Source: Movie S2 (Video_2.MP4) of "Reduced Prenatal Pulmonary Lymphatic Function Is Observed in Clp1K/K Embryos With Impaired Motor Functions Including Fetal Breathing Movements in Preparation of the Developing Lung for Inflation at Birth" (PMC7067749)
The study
The authors ask what role fetal breathing movements play in preparing the mouse lung for inflation at birth. They use mice with a kinase-dead form of the RNA kinase CLP1 (allele Clp1 K); homozygotes were already known to lose spinal motor neurons progressively late in gestation. They compare homozygous embryos with littermate controls.

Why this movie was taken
It is the control recording, a Clp1 K/+ (heterozygous) embryo at embryonic day 18.5. The pregnant mother was under isoflurane, her uterus was externalized, and the embryo was scanned inside it with micro-ultrasound (Vevo 3100, MX400 transducer, 30 MHz, 55 frames per second). Single greyscale panel, no fluorescent marker; brighter means stronger echo. The ruler at right is in mm. The mother is breathing, and her breathing can also move the picture. Recordings lasted 2 min, but no clock is printed and the playback speed of this clip is not stated. The genotype comes from the caption, not from a label in the frames.

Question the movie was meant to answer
Does the embryo's body move on its own during the recording, and if so, where, how and how often, apart from motion caused by the mother?

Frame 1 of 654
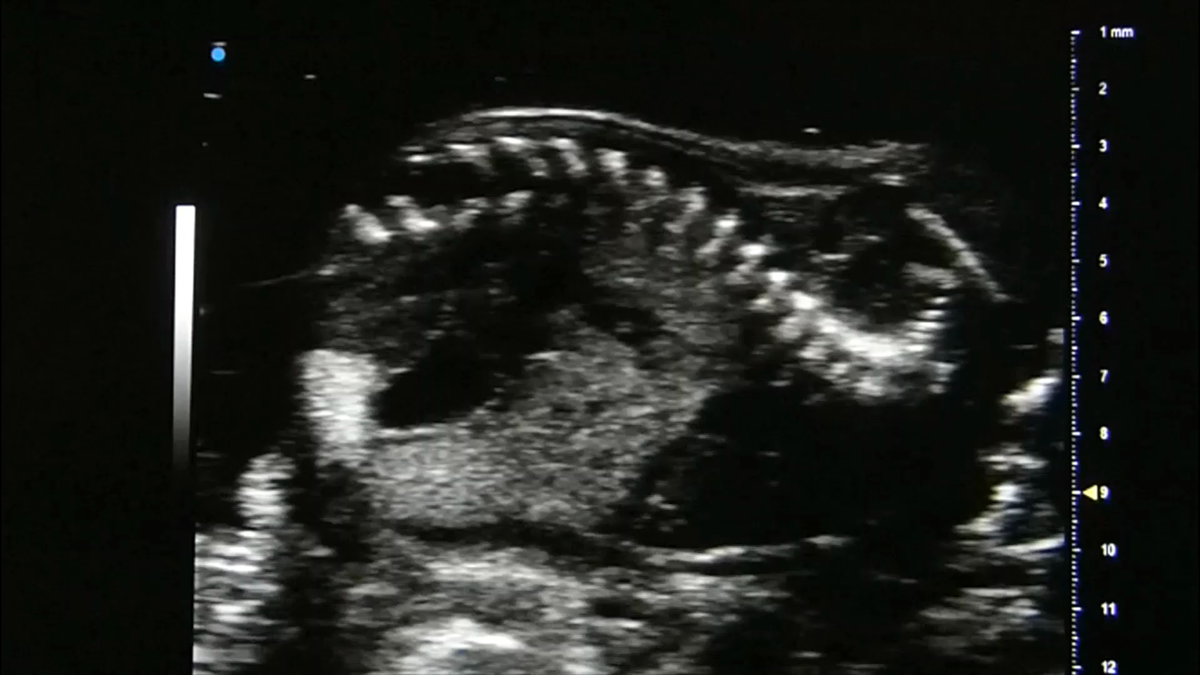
This is a near-term mouse embryo still inside the externalized uterus, with its placental circulation presumably supplying gas exchange while its motor system rehearses for birth. In late gestation, brainstem networks drive phrenic and intercostal motor neurons, so the diaphragm and rib muscles contract intermittently against fluid-filled lungs, and spinal circuits produce separate trunk and limb movements. This rhythmic stretch is known from other work to promote lung growth and maturation. The heterozygous control should retain the spinal motor neurons that Clp1 K/K homozygotes progressively lose, so it sets the reference for spontaneous movement, though maternal isoflurane can cross the placenta and dampen activity.

The embryo lies curled, its mineralizing skeleton returning a chain of strong, regularly spaced echoes, probably vertebrae and rib sections, along the back beneath a thin bright covering of skin and perhaps uterine wall. The finely textured mass in the trunk is probably liver. It borders an echo-poor region that could be fluid, a weakly reflecting organ or shadow behind bone, so I cannot yet place the diaphragm, or head and tail, securely. A single frame shows posture only. Fetal movement should deform one body part relative to its neighbours, whereas maternal breathing should mostly shift embryo and surroundings together.

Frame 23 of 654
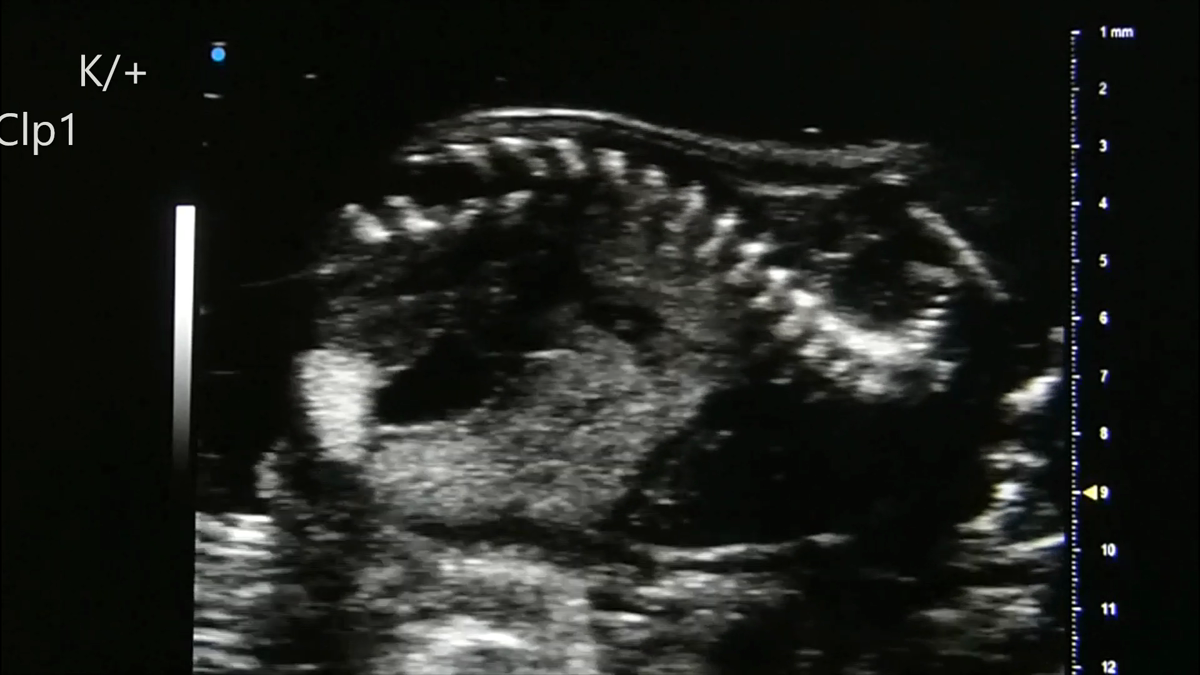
The embryo is mostly passive here: it holds its posture, then is briefly pushed from below, probably by one maternal breath. At frames 19 to 21 the tissue just outside the body wall heaves about 1.5 mm toward the back. The floor of the echo-poor pocket, where it meets the probable liver, rises about 0.4 mm, the strong ventral echo 0.3 mm, the lower spine 0.2 mm and the ribs only 0.1 mm. By 23 nearly everything has dropped back.

A maternal diaphragm contraction transmitted through abdominal organs to the uterus would explain this abrupt push and recoil, with displacement fading from outside toward the fetal back. A fetal diaphragm contraction cannot be excluded from one event, but it should start within the trunk and would not readily lift the underlying tissue. My earlier expectation that maternal breathing would shift embryo and surroundings together was too simple, because external pressure can also deform a soft fetus. I see no independent trunk or limb movement yet.

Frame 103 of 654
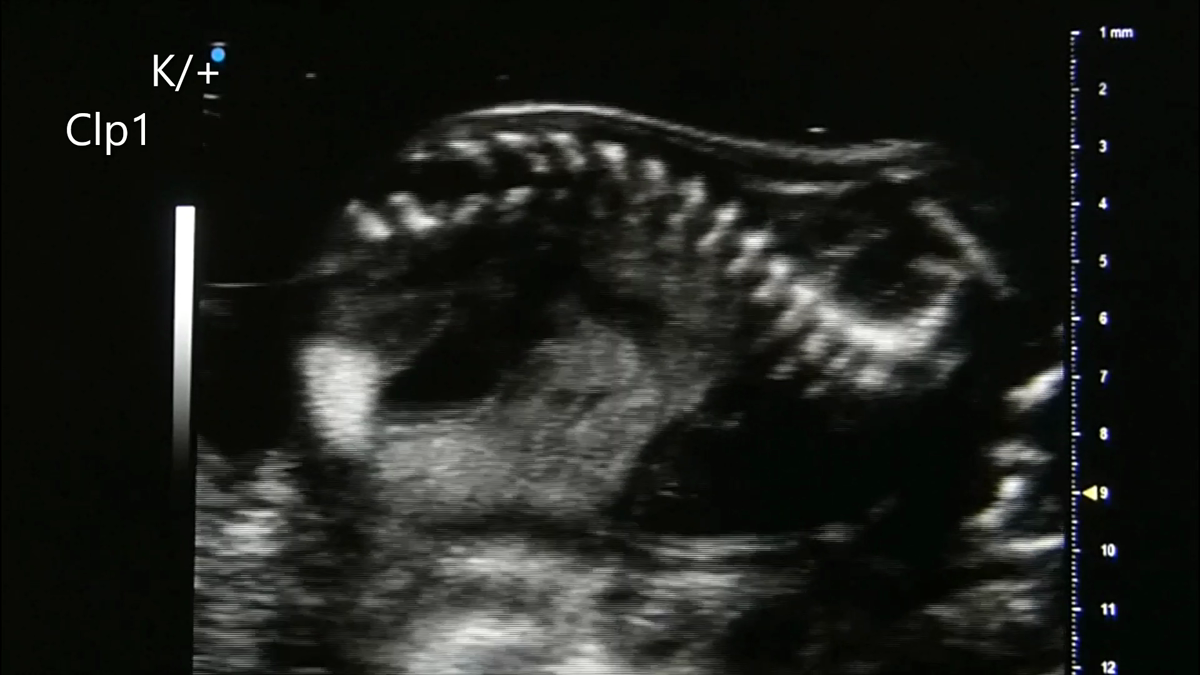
The embryo makes its first clear movement of its own here. It rests until 51; then, before the next push arrives, its trunk bends and rolls within about six frames. By 57 the lower spine has risen about 0.4 mm toward the back and shifted as far toward the ribs, the ribs and strong ventral echo have sunk about 0.3 mm, and the probable liver has bunched into a steep lobe. The tissue outside the body wall has not moved, so the force probably comes from spinal motor neurons driving axial muscle; a uterine contraction remains possible. The skeletal chain splits into a smooth arc and a second row of echoes, so the body also turns through the imaging plane.

A maternal push lands on the bent trunk at 61 to 65. The outside tissue falls by 67, but the trunk stays bent and relaxes more slowly, until about 79. Near 83 the liver alone slides about 0.06 mm away from the ribs and back again, perhaps one fetal breath.

At 103 another push is rising; pushes at 19, 63 and now suit a slow maternal breathing rhythm.

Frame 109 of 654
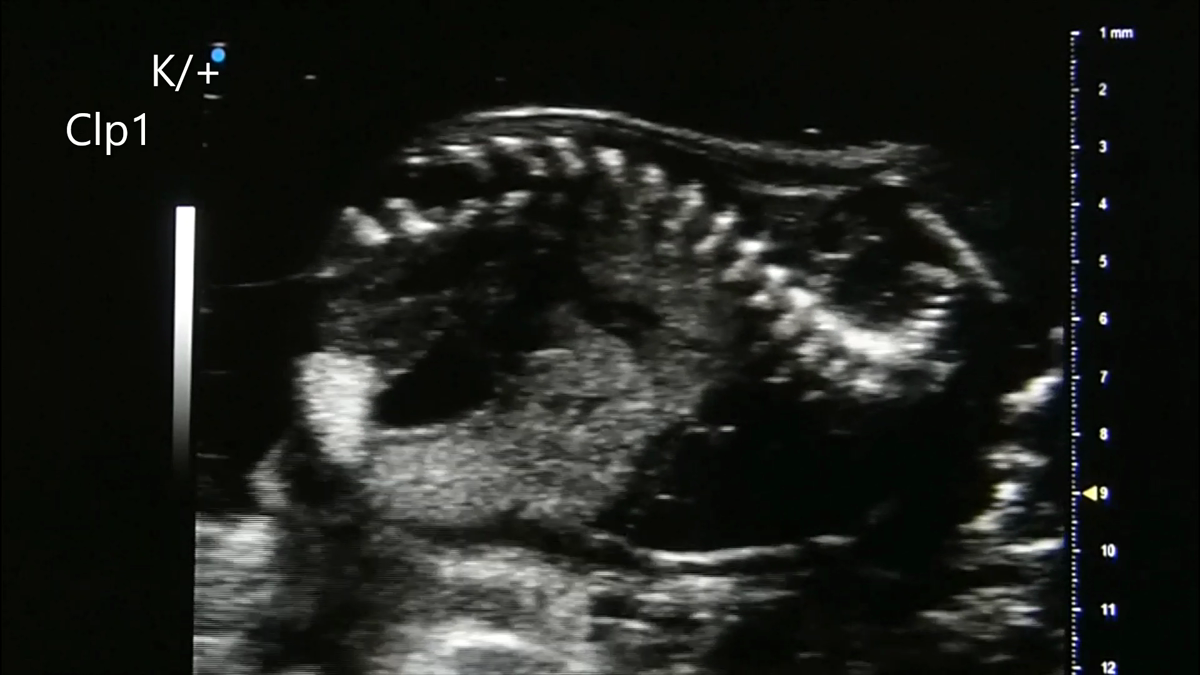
The embryo takes the full force of the push and then recoils as the supporting tissue withdraws. At 103 the outside tissue is already up about 1.2 mm, while the strong ventral echo has risen less than 0.1 mm; the fetal viscera follow, and the crest comes at 105. There the outside tissue stands about 1.5 mm high, the floor of the echo-poor pocket 0.4 mm, the ventral echo 0.3 mm, the lower spine 0.2 mm and the ribs 0.1 mm. By 109 the organs are back in place and the outer tissue nearly so.

Motion that begins outside, and fades toward the back, favours a maternal breath passed through the uterus. Fetal diaphragm contraction would be expected to move the liver first, without such a large displacement outside.

At 108 a small, bright projection appears between the ventral echo and the falling tissue, and it is still there at 109. It may be a membrane or tissue fold exposed as the surfaces part. A limb tip entering the plane is possible, but its appearance with the recoil is not evidence of an active kick.

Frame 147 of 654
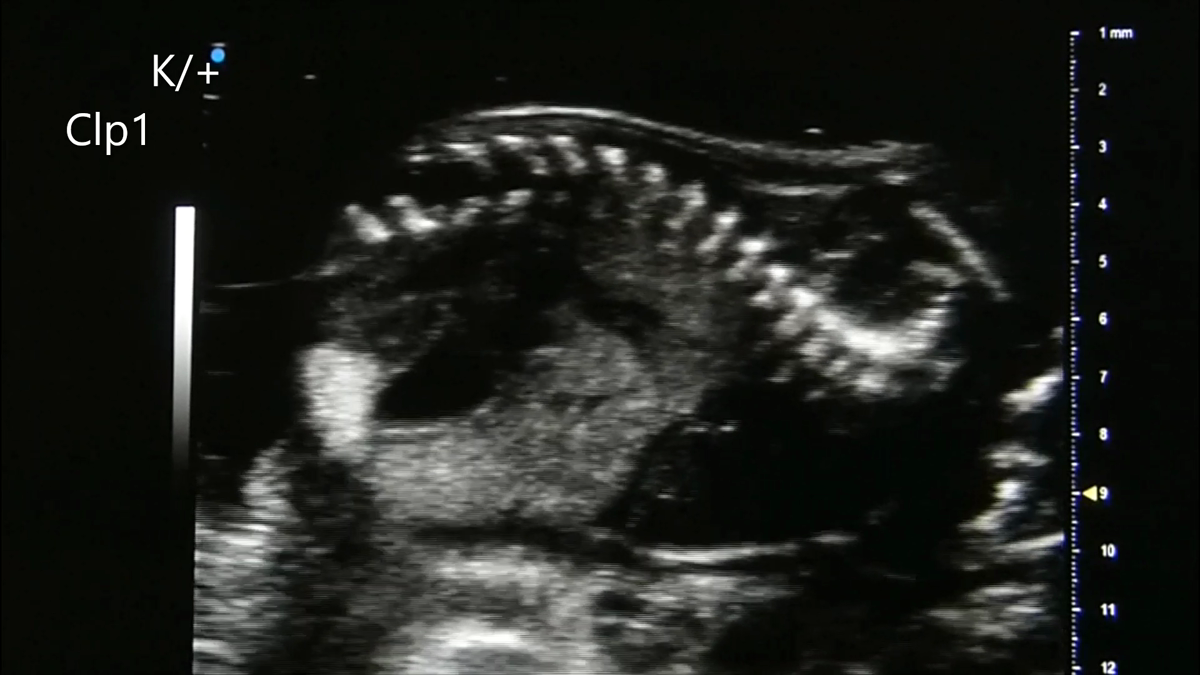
The embryo rests through most of this interval, except for one small internal movement that may be a fetal breath. Between 123 and 127 the probable liver slides about 0.1 mm away from the ribs, toward the belly and lower trunk, and returns by about 131 to 133. The ribs, spine, strong ventral echo and outside tissue move far less or not at all, so no maternal push explains it. A brief fetal diaphragm contraction would drive the liver this way; gut or stomach movement is possible, and a single event cannot decide. Fetal breathing is known to come in episodes, and isoflurane may depress it.

By 147 another push is probably starting. The ventral echo and the liver's upper edge have risen less than 0.1 mm, and the supporting tissue is blurred as if moving fast. Coming roughly 40 frames after the previous push, it strengthens the case for regular maternal breathing.

The small projection I noted at 108 stays in place throughout the pause, so it is probably part of the resting anatomy, with nothing to suggest a kicking limb.

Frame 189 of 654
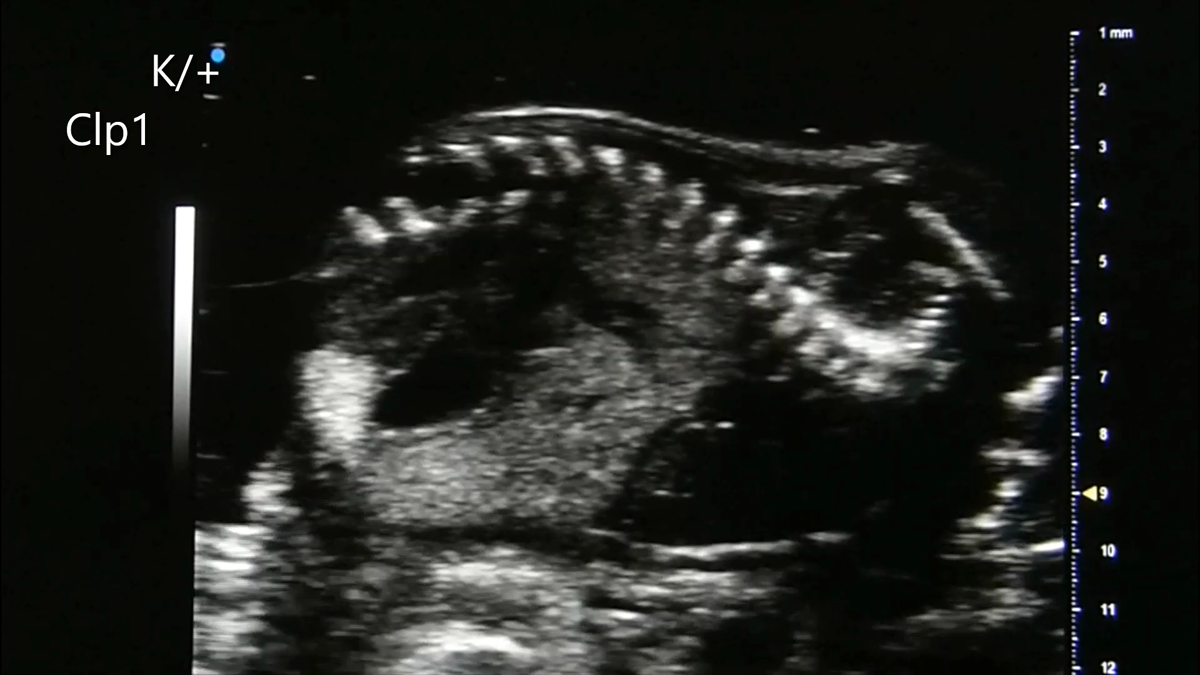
The embryo rides out one more external push, then moves its liver slightly while the rest of its trunk is quiet. The push crests at 149, with the tissue outside the body wall about 1.5 mm high, the floor of the echo-poor pocket and the strong ventral echo 0.3 to 0.4 mm, and the lower spine about 0.2 mm. At 153 to 154 the outer tissue is still falling although the viscera are nearly home, so recoil outside lags. Larger motion outside the embryo than inside it again fits a maternal breath transmitted through the uterus.

At 167 to 171 the probable liver slides about 0.06 mm away from the ribs and returns by 175, much as it did near 127, with the vertebral and rib echoes still. Brief, repeated motion confined to the liver strengthens the idea of single fetal diaphragm contractions, though visceral movement is not excluded. From 177 to 189 the liver edge drifts back slowly, probably settling.

The next push is about due but has not visibly begun, so the maternal cycle is probably a little longer than 40 frames.

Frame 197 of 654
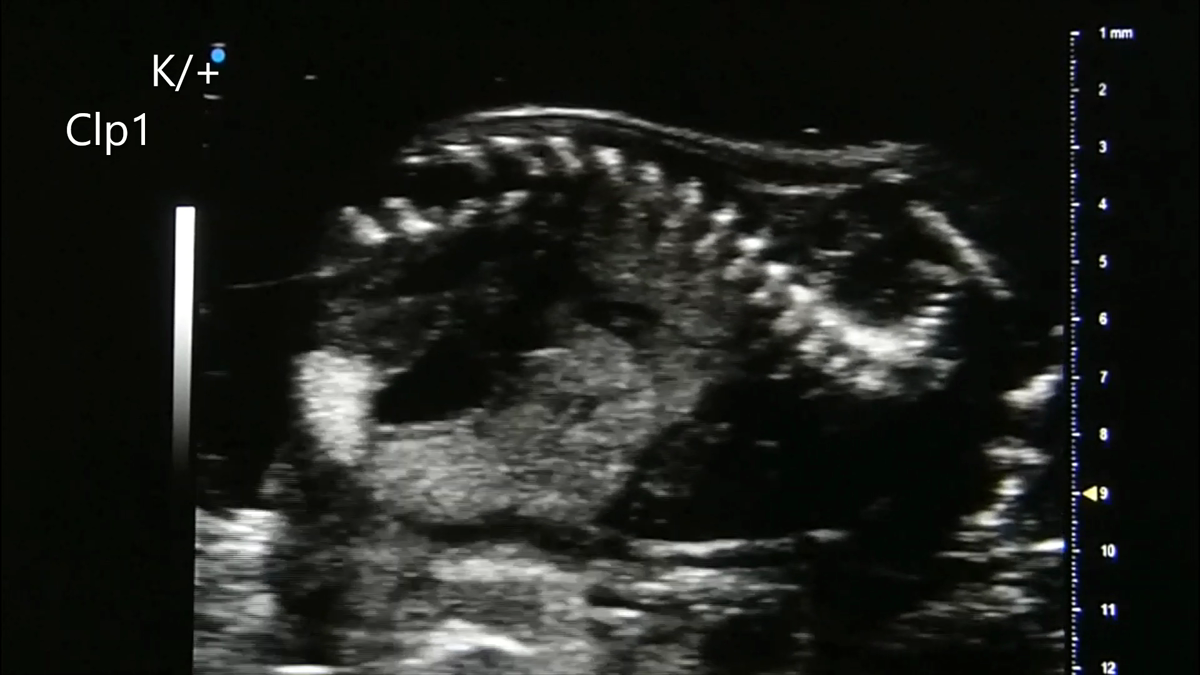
The embryo takes another external push and recoils, again without contributing a clear movement of its own. By 192 to 193 the supporting tissue just outside the body wall has heaved about 1.5 mm toward the back, while the strong ventral echo rises only about 0.3 mm and the adjoining edge of the probable liver about 0.45 mm, flattening the floor of the echo-poor pocket. The lower spine follows by about 0.25 mm and the ribs by only 0.1 mm, so force is probably entering from the maternal side and being partly absorbed by soft fetal viscera. By 196 to 197 these organs have nearly recovered, though the outside tissue remains slightly raised.

The push comes roughly 40 to 45 frames after the last, as expected for slow maternal breathing under isoflurane. Afterward, a small echo-poor cleft between the liver and the tissue near the spine looks more distinct, probably because the organs resettled at a slightly different angle to the imaging plane; this alone does not indicate a fetal breath.

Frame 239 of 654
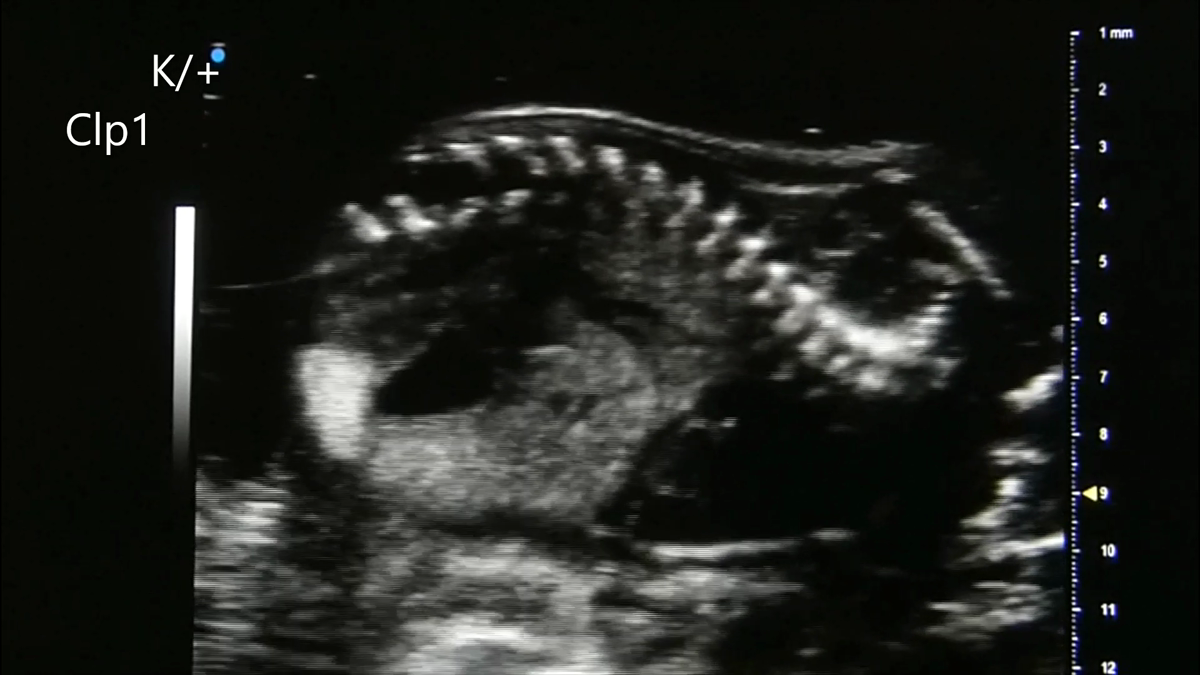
The embryo rests for most of this interval, then takes another push, still without a recognizable movement of its own. From 197 to 203 the outer tissue finishes recoiling while the probable liver settles by less than 0.1 mm, and from 209 to 231 the liver and skeleton hold still. No liver slide like those near 127 and 169 appears, so that movement is not a fixed part of each maternal cycle.

The push begins gently by 232 to 233 and crests at 235 to 237, where the outside tissue stands about 1.5 mm high, the floor of the echo-poor pocket 0.4 mm, the ventral echo 0.3 mm, the lower spine 0.2 mm and the ribs 0.1 mm. At 239 it is already recoiling: the outside tissue, smeared by speed, is still up about 0.75 mm, while the viscera are nearly home. Six pushes now recur every 42 to 44 frames, a regularity unlike episodic fetal activity.

The small projection fades as the push builds, having reappeared by 204 after recoil, so it probably belongs to a membrane or tissue fold rather than a limb.

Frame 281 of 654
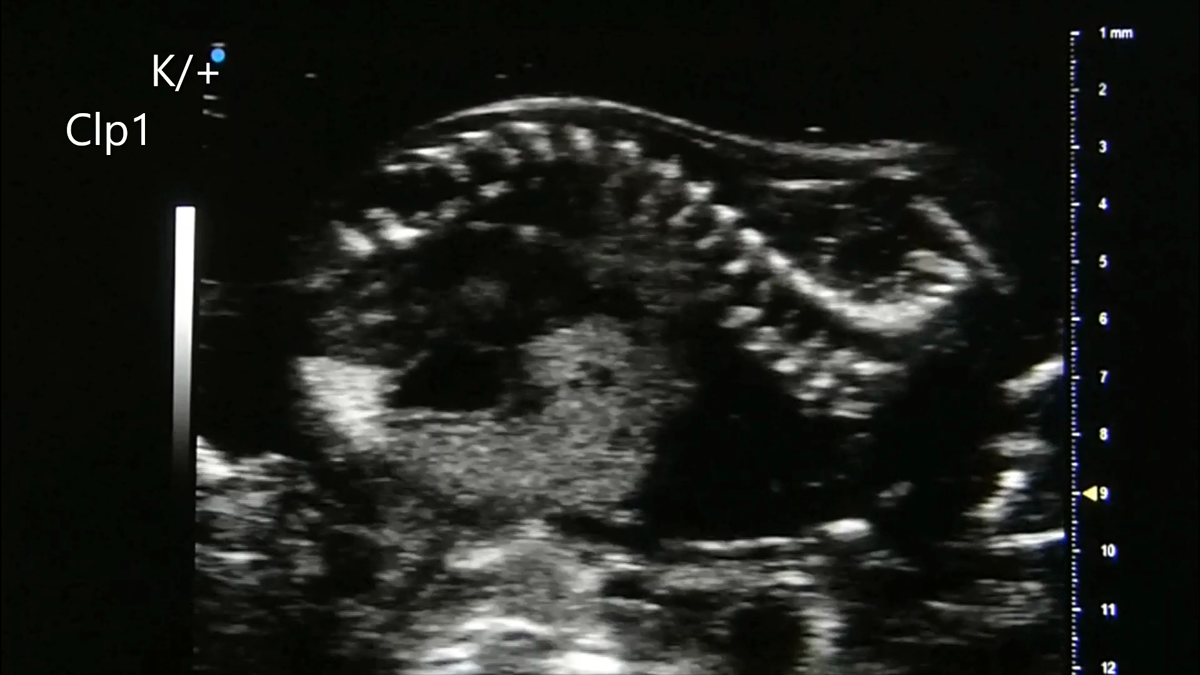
The embryo repeats the trunk bend and roll seen at 53, again apparently by its own effort. The last push is over by 241, and at 247 to 251 the probable liver alone slides about 0.07 mm away from the ribs and returns, another possible fetal breath. Then, from 264, the lower spine rises about 0.45 mm toward the back and shifts as far toward the ribs within six to eight frames. The ribs and the strong ventral echo sink about 0.4 mm, the liver bunches into a steep lobe, and the spine separates into a smooth arc and a second row of echoes.

The tissue just outside the ventral body wall does not rise meanwhile, and the next push is more than ten frames away, which argues against a maternal breath or whole-image drift. Spinal motor neurons driving axial muscles would explain the brisk onset and sustained hold; a fetal breath would involve the spine less. A uterine contraction remains possible.

The next push, on schedule at 279 to 281, loads the embryo in its bent posture, tilting the ventral echo.

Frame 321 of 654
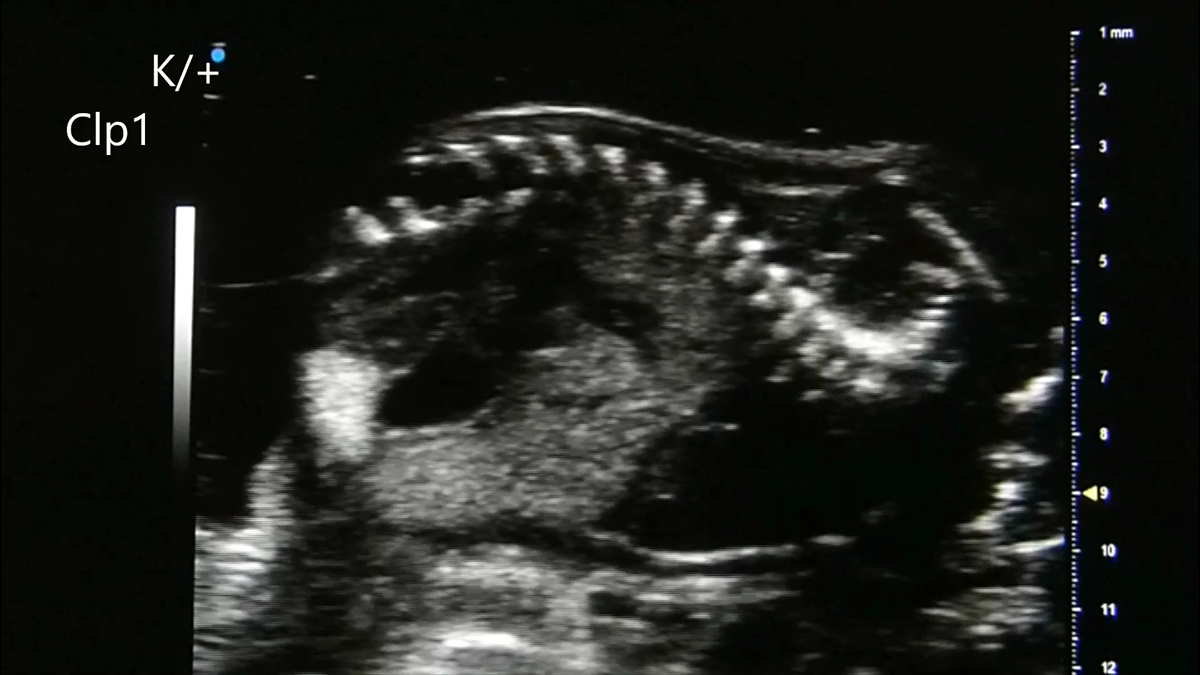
The embryo relaxes back to its resting posture, as it did after its first trunk movement. By 287 the outside tissue has dropped about 1.5 mm. The lower spine is then still displaced by about 0.25 mm, and it settles over the next ten frames; the probable liver loses its steep lobe and the two rows of spinal echoes merge into one chain. At 67 to 79 the trunk likewise stayed bent after the outside tissue had fallen. Posture outlasting the push argues against a maternal breath simply rolling the body back, and suits axial muscles relaxing over a similar time course, though passive settling may contribute.

At 301 to 305 the liver alone slides about 0.06 mm away from the ribs and returns by 309, with the spine and ventral echo almost still. This again looks like a brief, single fetal breath, although visceral movement remains possible.

By 321 the outside tissue is smeared and its projection lengthened while the trunk has barely shifted; arriving about 40 frames after the last push, this is probably the next maternal breath beginning.

